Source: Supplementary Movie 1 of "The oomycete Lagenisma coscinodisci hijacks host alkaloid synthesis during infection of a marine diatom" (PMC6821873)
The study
The authors keep a laboratory co-culture of the marine centric diatom Coscinodiscus granii and the oomycete Lagenisma coscinodisci, a parasitoid that grows inside the diatom cell. Both were isolated from plankton at Helgoland, North Sea. They compare the metabolites of healthy and infected diatoms and test what some of these compounds do.

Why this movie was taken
It is part of the basic description of the parasite's life cycle in its living host. It is a single-panel light microscopy view in natural colour; no stain or fluorescent marker is mentioned, so colours report no probe. No drug treatment is mentioned. The whole round diatom near the centre is the main subject; part of a second cell lies at lower left. No structures are labelled in the frames. The playback is sped up 8 times; the real frame interval and total duration are not given, and no clock is printed. Scale bar 25 µm.

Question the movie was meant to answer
What do the parasite and its host cell do over the filmed period, where in the field, and how quickly?

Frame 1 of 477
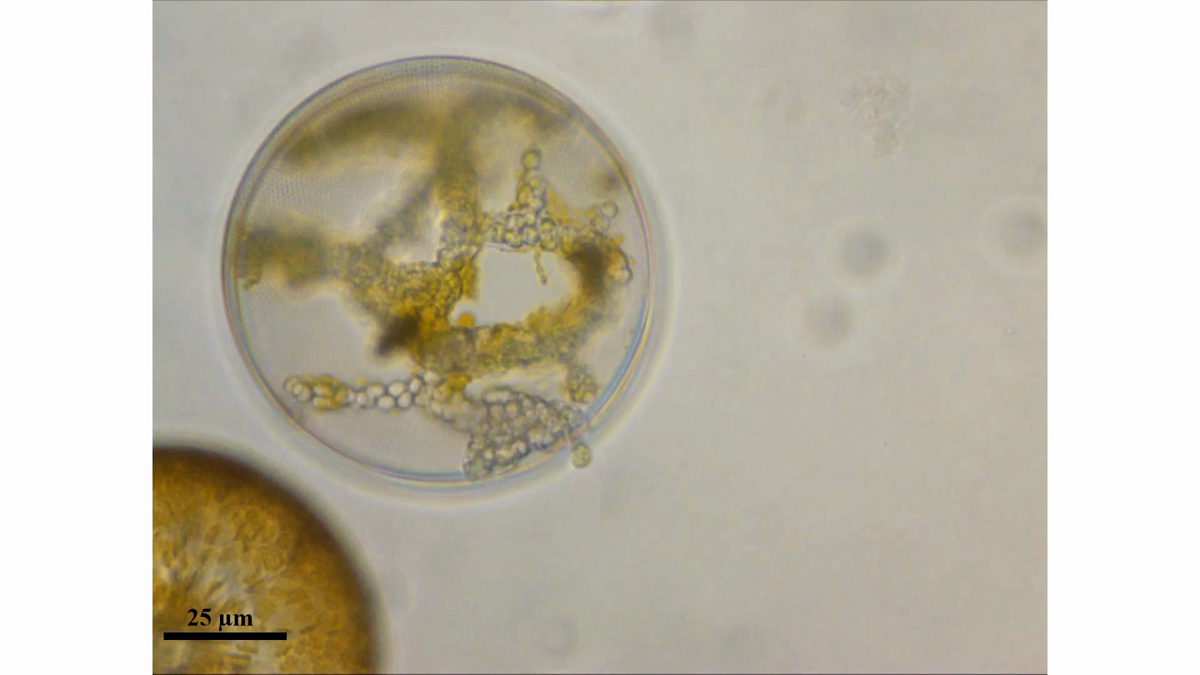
The system is a parasitoid and its host: the oomycete *Lagenisma* lives inside the silica shell of *Coscinodiscus* and turns diatom cytoplasm into its own spores. From other work, a motile zoospore settles on the diatom and sends a germ tube through the shell. A branching, wall-bound thallus then fills the host, and eventually the whole thallus becomes a sporangium, cleaving into zoospores that leave through a discharge tube.

This host, about 90 µm across, is at the end of that sequence and is almost certainly dead. Its shell and pore pattern are intact, but its plastids have collapsed into irregular brown strands with empty space between them. The neighbouring diatom is still densely packed with golden-brown plastids and looks healthy, although early infection can't be excluded.

Inside the dead host, chains and sacs of rounded bodies about 4–5 µm wide are probably lobes of thallus already cleaved into spores. The largest sac tapers to the cell margin, where one similar body sits just outside, seemingly joined by a thin neck. This is probably the discharge tube with a spore at its mouth, though an empty cyst left at the original entry site could look similar. The movie will test this: spores should move through that point, and the sac should empty.

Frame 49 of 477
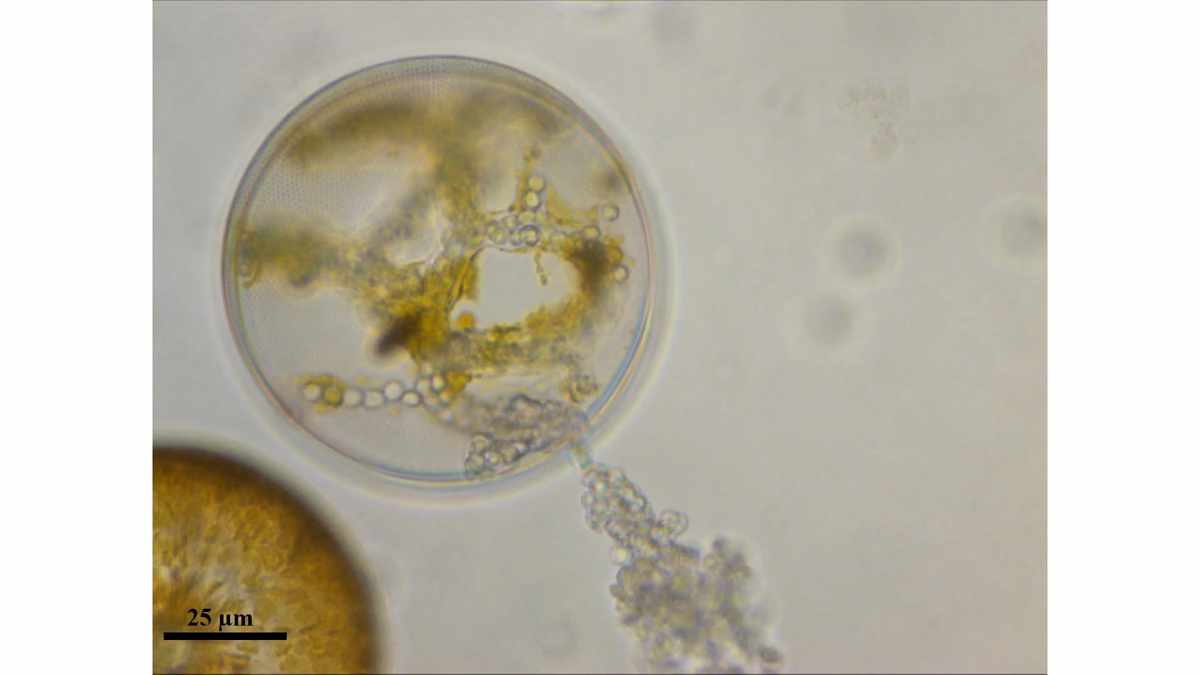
The sporangium has opened, and the parasite is discharging spores through a single short tube at the host margin. The exit stays closed through frame 14. By frame 15 the body outside has been replaced by a tube reaching roughly 10 µm from the host, with a spore-sized swelling at its tip. About six spores are out at frame 16, about a dozen at 17, and by now a plume more than 50 µm long reaches the edge of the view. Opening within a single frame fits the failure of a sealed tip, so the body outside was probably the closed end of the discharge tube rather than a spore, and the empty entry cyst is now unlikely.

Spores squeeze through the tube nearly in single file. Pressure in the sporangium, perhaps osmotic swelling, is a likely driver, but cannot be seen here.

The sac beside the exit remains largely full, while the distant chains thin out and the side chain's outer end shifts inward. The lobes therefore seem to form one connected sporangium that refills the sac. Released spores stay clumped rather than swimming away, possibly held by mucilage or not yet motile. The host's pigmented remains largely stay behind.

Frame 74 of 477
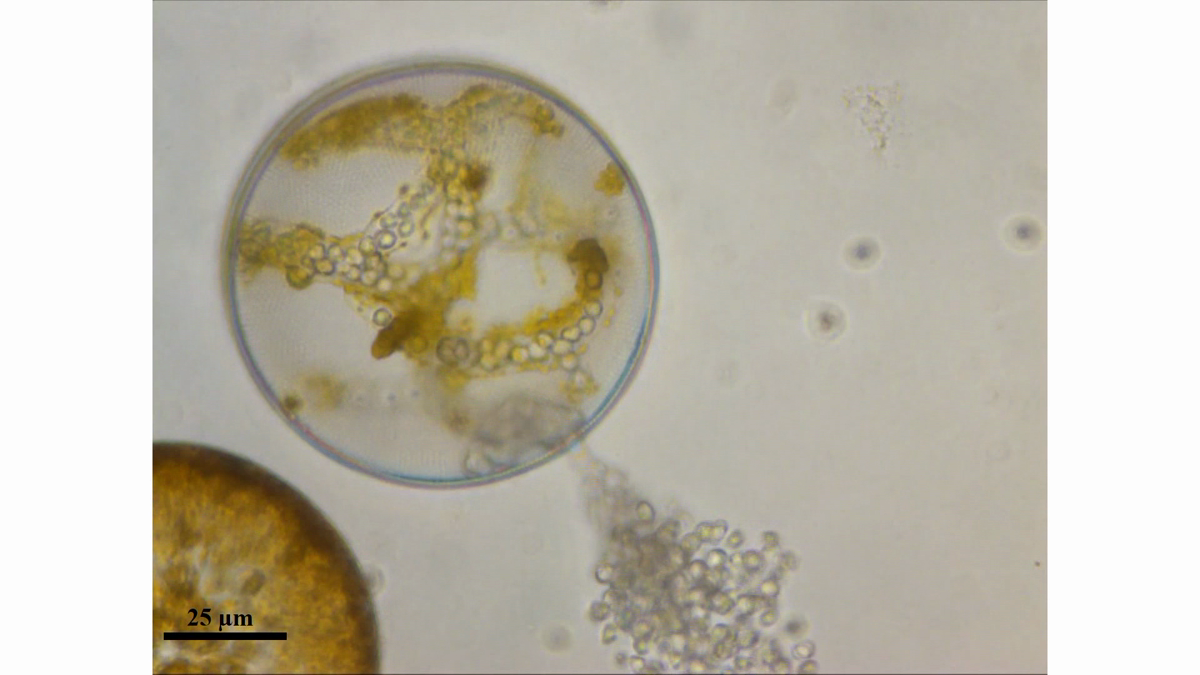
The parasite keeps discharging through the one tube. Spores just outside the mouth rearrange from frame to frame, and the cloud beyond them gradually broadens from roughly 35 to 45 µm. The sac inside the exit stays packed through frame 70, so inflow from the connected lobes still roughly matches loss.

The focus then shifts to another depth, which explains why the side chain fades and the sac blurs; neither has emptied. This plane reveals many more spores, in a branched lobe across the far half of the host and in a row bordering the central clear area. Much of the sporangium is therefore still loaded, and my earlier remark that distant chains were thinning may partly reflect viewing only one depth.

Outside, rounded spores with small gaps between them now show at the cloud's edge. The clump may be loosening, though sharper focus contributes. None visibly swims off, so they may still be maturing or held in mucilage. The neighbouring diatom shows no clear change.

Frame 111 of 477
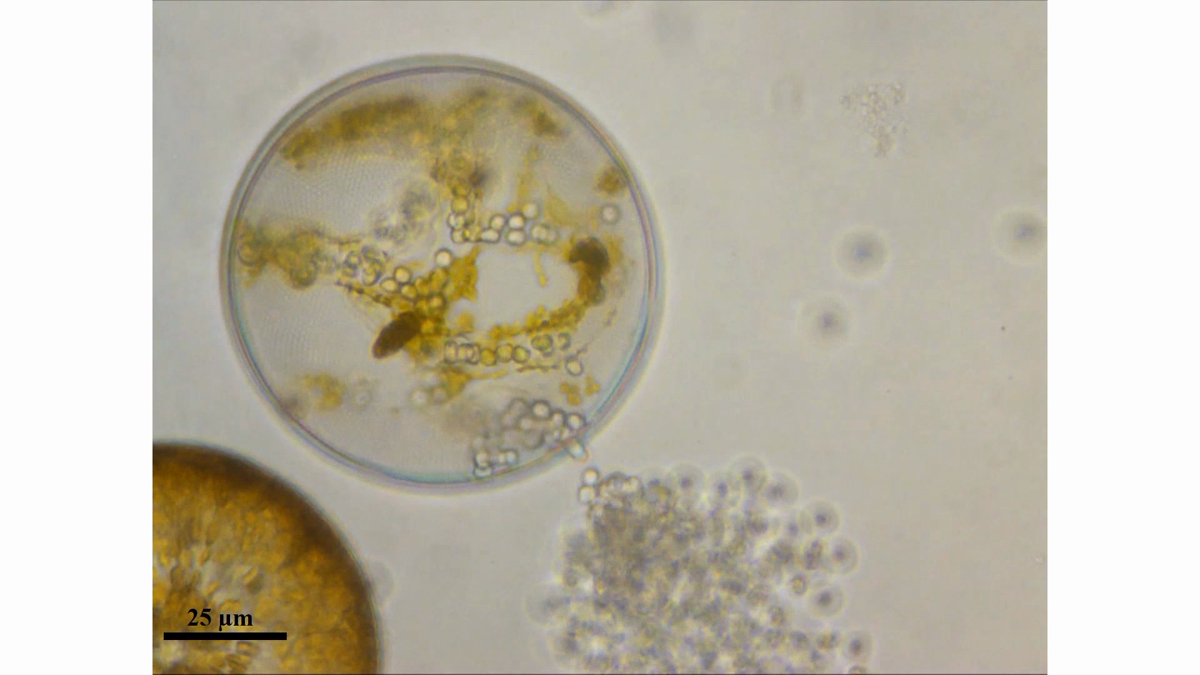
The sporangium is still discharging, and released spores are spreading passively instead of swimming off. The cloud widens from about 45 to 60 µm by frame 99 and somewhat further by now, though defocus enlarges its final outline. Its outer spores come sharp at about the same depth as loose debris, well away from the exit plane. They have probably spread along the glass as new arrivals push from behind. Gaps between them support loosening of the clump, but none departs on its own.

When focus returns to the exit, a narrow, bright body spans the tube and elongated spores lie just beyond it; most spores elsewhere are round. Spores probably deform as they squeeze through, which would fit a soft surface rather than a rigid wall.

The exit sac now shows separate spores with clear gaps, so its outflow may have begun to exceed refilling. Distant lobes still hold many spores, but changing depth prevents a fair count.

The neighbouring diatom keeps its dense plastids, but a spore-sized body comes sharp against its rim around frames 80–96. The cloud's edge is then still more than 30 µm away, so this body probably did not come from the present release. It may be a cyst attached earlier, which keeps early infection of that cell possible.

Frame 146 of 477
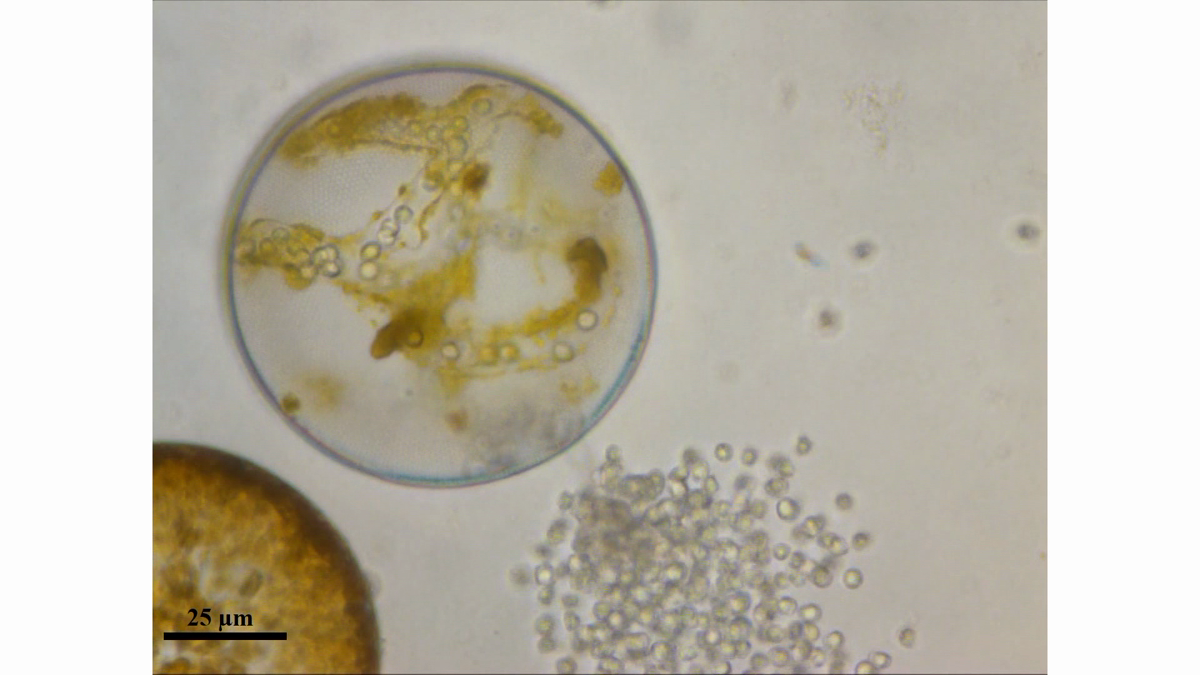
The sporangium keeps emptying through its single tube, now apparently in small bursts. At one matched depth, a drawn-out string of spores links the mouth to the cloud at frame 117. By 129 only one or two rounded spores sit just outside, and at 134 and 140 the tube again holds a bright, narrow body. Supply to the exit is probably becoming uneven: the row bordering the central clear area loosens into more widely spaced spores, while the exit sac remains occupied but gappy. That supports drainage of connected lobes toward the tube.

The focus then moves to the depth of the loose debris. Here well over a hundred released spores are separate, round and similar in size, so those deformed in the tube evidently recover their shape. They spread about 80 µm across, probably settled along the glass, with a denser pile still near the exit. None clearly swims, and flagella are not resolved. Other lobes at this depth still hold spores, so discharge is unfinished; the neighbouring diatom shows no clear change.

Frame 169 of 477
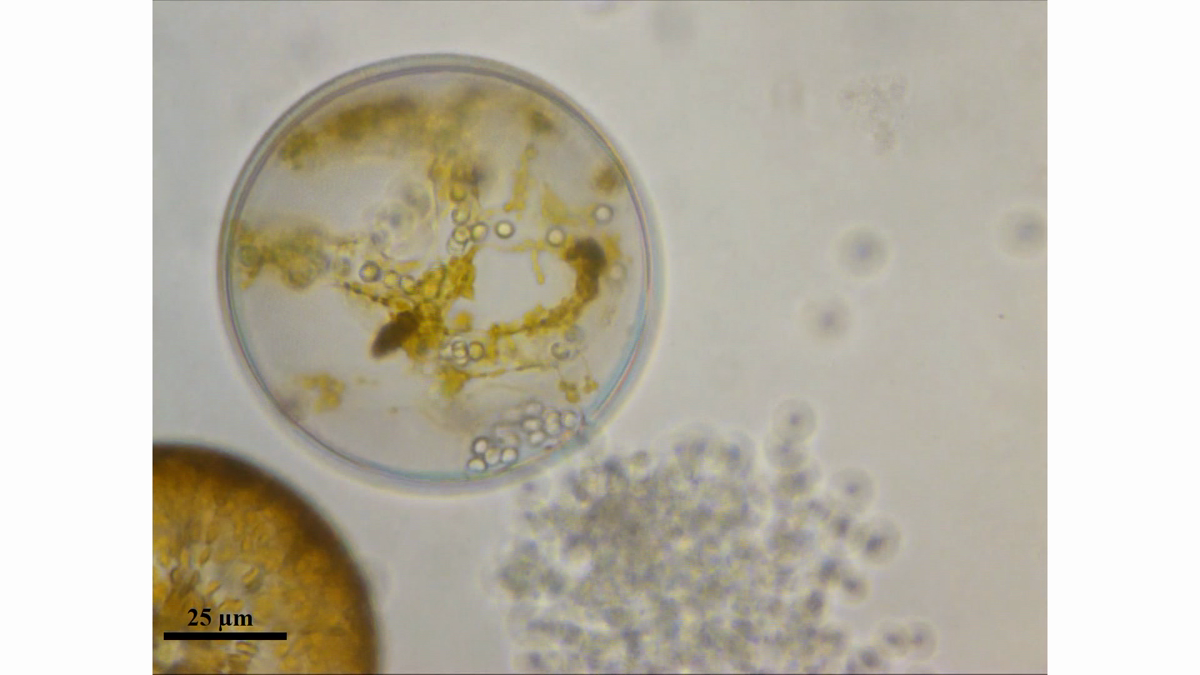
The sporangium is running low at its exit while spores still sit in its remote lobes, so discharge now seems limited by supply rather than by the tube. When focus returns to the exit, the sac holds only about a dozen separate, round spores with clear spaces between them, where it was once packed. No elongated spore clearly spans the tube at frame 169, which suggests a lull but could be a gap between two passages.

Farther in, scattered spores remain around the central clear area. One, in the lobe bordering it, shifts a few micrometres along the lobe away from the nearest shell margin, consistent with slow drainage by a roundabout route.

While the released spores stay in focus, to about frame 157, they jostle and rearrange slightly. The outermost ones barely move, so passive drift or very weak motility fits better than swimming. The cloud's later blurring reflects focus, not dispersal. The neighbouring diatom keeps its dense plastids.

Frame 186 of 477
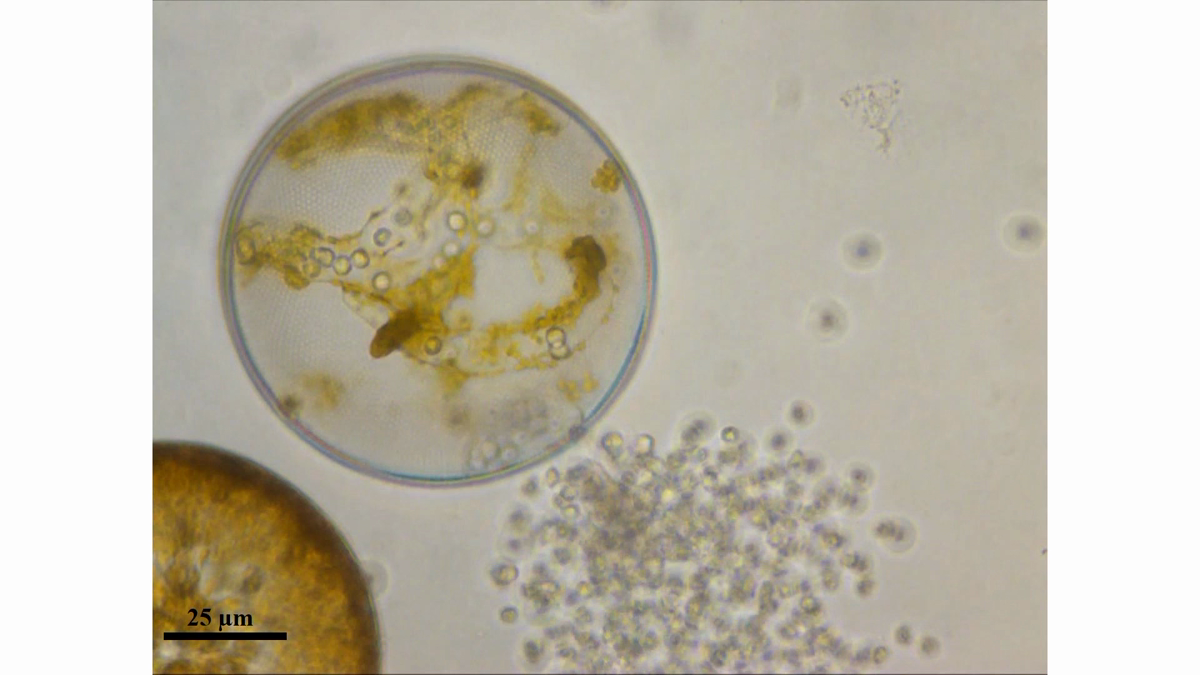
The sporangium's discharge has slowed to a near standstill at the exit, although spores remain inside. At matched depths (frames 169 and 180), the exit sac still holds roughly a dozen spores that only shift slightly, and no spore clearly crosses the tube. Brief passages could be missed while the focus moves.

The partly empty sac keeps its outline: around frames 172–177 a fine boundary tapers to the exit with clear space between spores. The thallus therefore probably has a wall that does not collapse as it empties, with fluid replacing the spores. That argues against elastic squeezing as the main force now; falling pressure or weak spore motility could explain the slowdown, but neither is visible.

Deeper focus shows separate, round spores still scattered in remote lobes, so the sporangium is not spent. Outside, the cloud sharpens without dispersing, and its outlying spores hold their places. They may still be immature, encysted or held in mucilage. The neighbouring diatom shows no clear change.

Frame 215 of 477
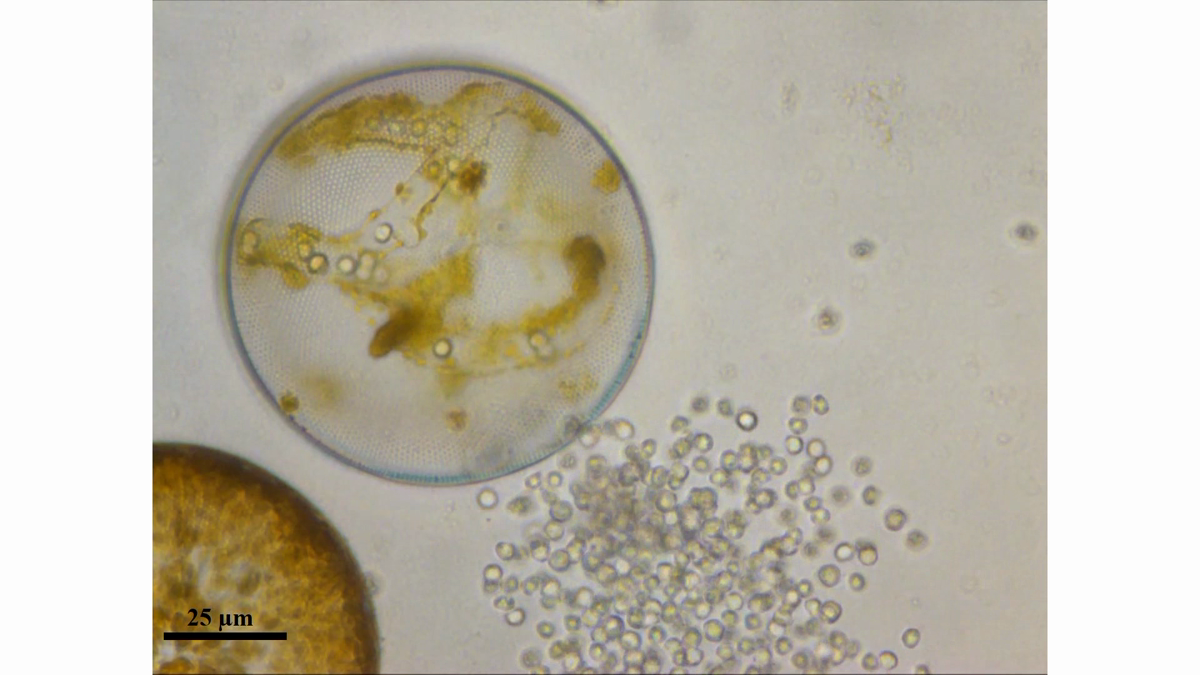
The released spores keep rearranging independently, although none swims away. With the cloud in steady focus from about frame 201, neighbouring spores change places and gaps between frames, about as quickly as when the cloud was last in focus around frames 147–157. This looks like continued weak activity that focus had hidden, rather than a sudden onset. One spore at the cloud's host-facing edge ends up about 10 µm out from the pack, beside the shell. Loose debris beyond the cloud stays put, so bulk flow is a less likely cause, unless that debris is stuck to the glass. Weak flagellar beating in spores still maturing or loosely held in mucilage is a plausible explanation. Slow relaxation of the crowded pile could look similar, and no flagella are resolved.

Inside the host, the retained spores hardly move once focus settles; the pair in the lobe nearest the exit side keeps its place. The far lobe also still holds a row of spores, so these are stranded or very slow to drain. The exit sac is out of focus, so continued discharge can't be judged. The neighbouring diatom remains densely pigmented.

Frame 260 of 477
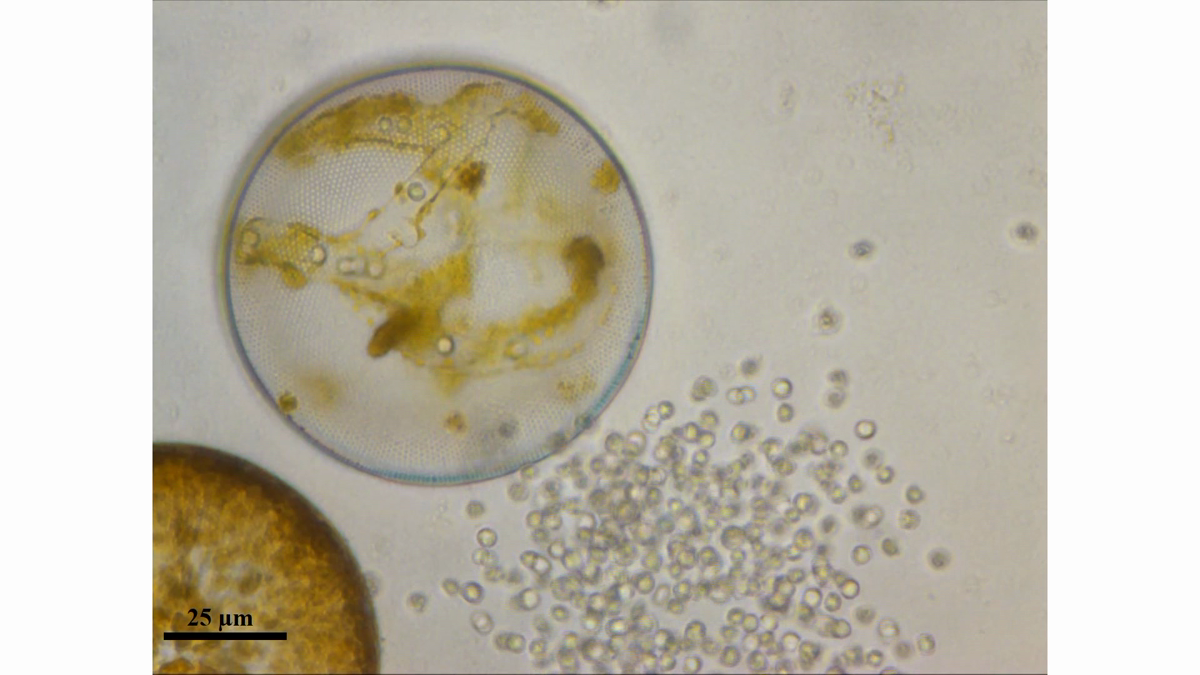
The released spores go on jostling one by one, and the cloud is loosening from its edges without a clear rise in activity. With focus nearly steady, it broadens from roughly 90 to about 100–105 µm, counting outliers now on the side toward the healthy diatom. Neighbours rearrange no faster than around frames 195–226. Many spores appear as overlapping double outlines because successive images are averaged here, so this is neither division nor a burst of swimming. Nearby debris stays put, so weak flagellar activity fits better than flow, though no flagella are resolved and none swims far.

One released spore starts just beyond the host margin near frame 228 and passes inward across the shell's outline, ending about 8 µm inside it by 260. It probably slips beneath or over the shell, so blurred bodies near the exit are not all contents of the sac.

Inside the host, my suggestion that retained spores were mostly stranded looks too strong. One spore leaves the far lobe and moves several micrometres along the connecting strand, while another ahead of it joins the row beside the central clear area. These lobes therefore seem still connected, and spores can travel through them one at a time, by their own motility or residual flow. The neighbouring diatom keeps its plastids and the small body on its rim.

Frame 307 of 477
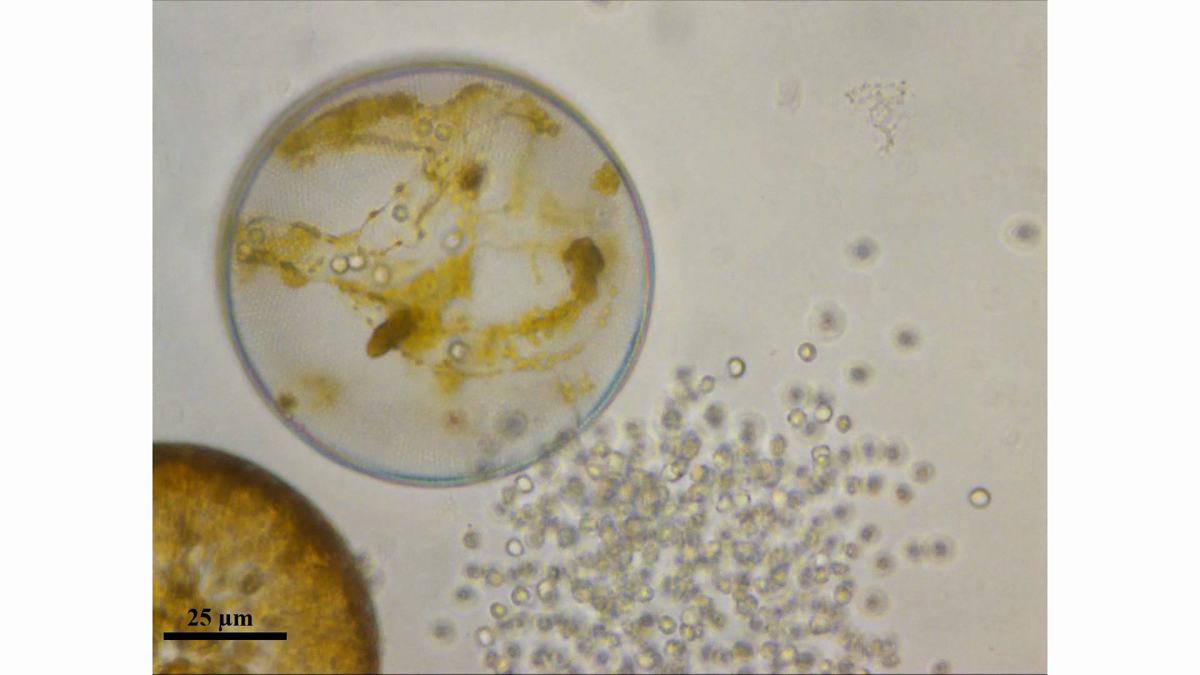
A released spore has reached the healthy diatom, and others are separating from the cloud. One outlier travels about 15 µm across the gap. It comes beside the spore-sized body already on that diatom's rim near frame 280, backs off by nearly 3 µm, then moves about 9 µm between frames 292 and 298 to lie against the rim itself, where it stays until focus leaves at 306–307. Nearby debris stays fixed, so this halting approach favours weak self-propulsion, probably by flagella that are not resolved. Contact may be chance or attraction; no attachment or germ tube is visible, and the diatom's plastids look unchanged.

On the opposite side, one spore sits about 8 µm beyond the cloud's outer edge by frame 307, having moved roughly 7 µm since 299. It is sharp when most of the cloud blurs, so released spores occupy several depths and my picture of a layer settled on the glass was too flat. At 301–303, with focus near the glass, several bodies overlapping the host's margin become sharp. They are released spores lying against or beneath the shell, not retained ones.

Inside the host, one of the pair in the exit-side lobe disappears between frames 268 and 276 while another spore nearby stays sharp. It probably moved on, although its exit isn't seen. Spores in the connecting strands also shift, so slow drainage continues.

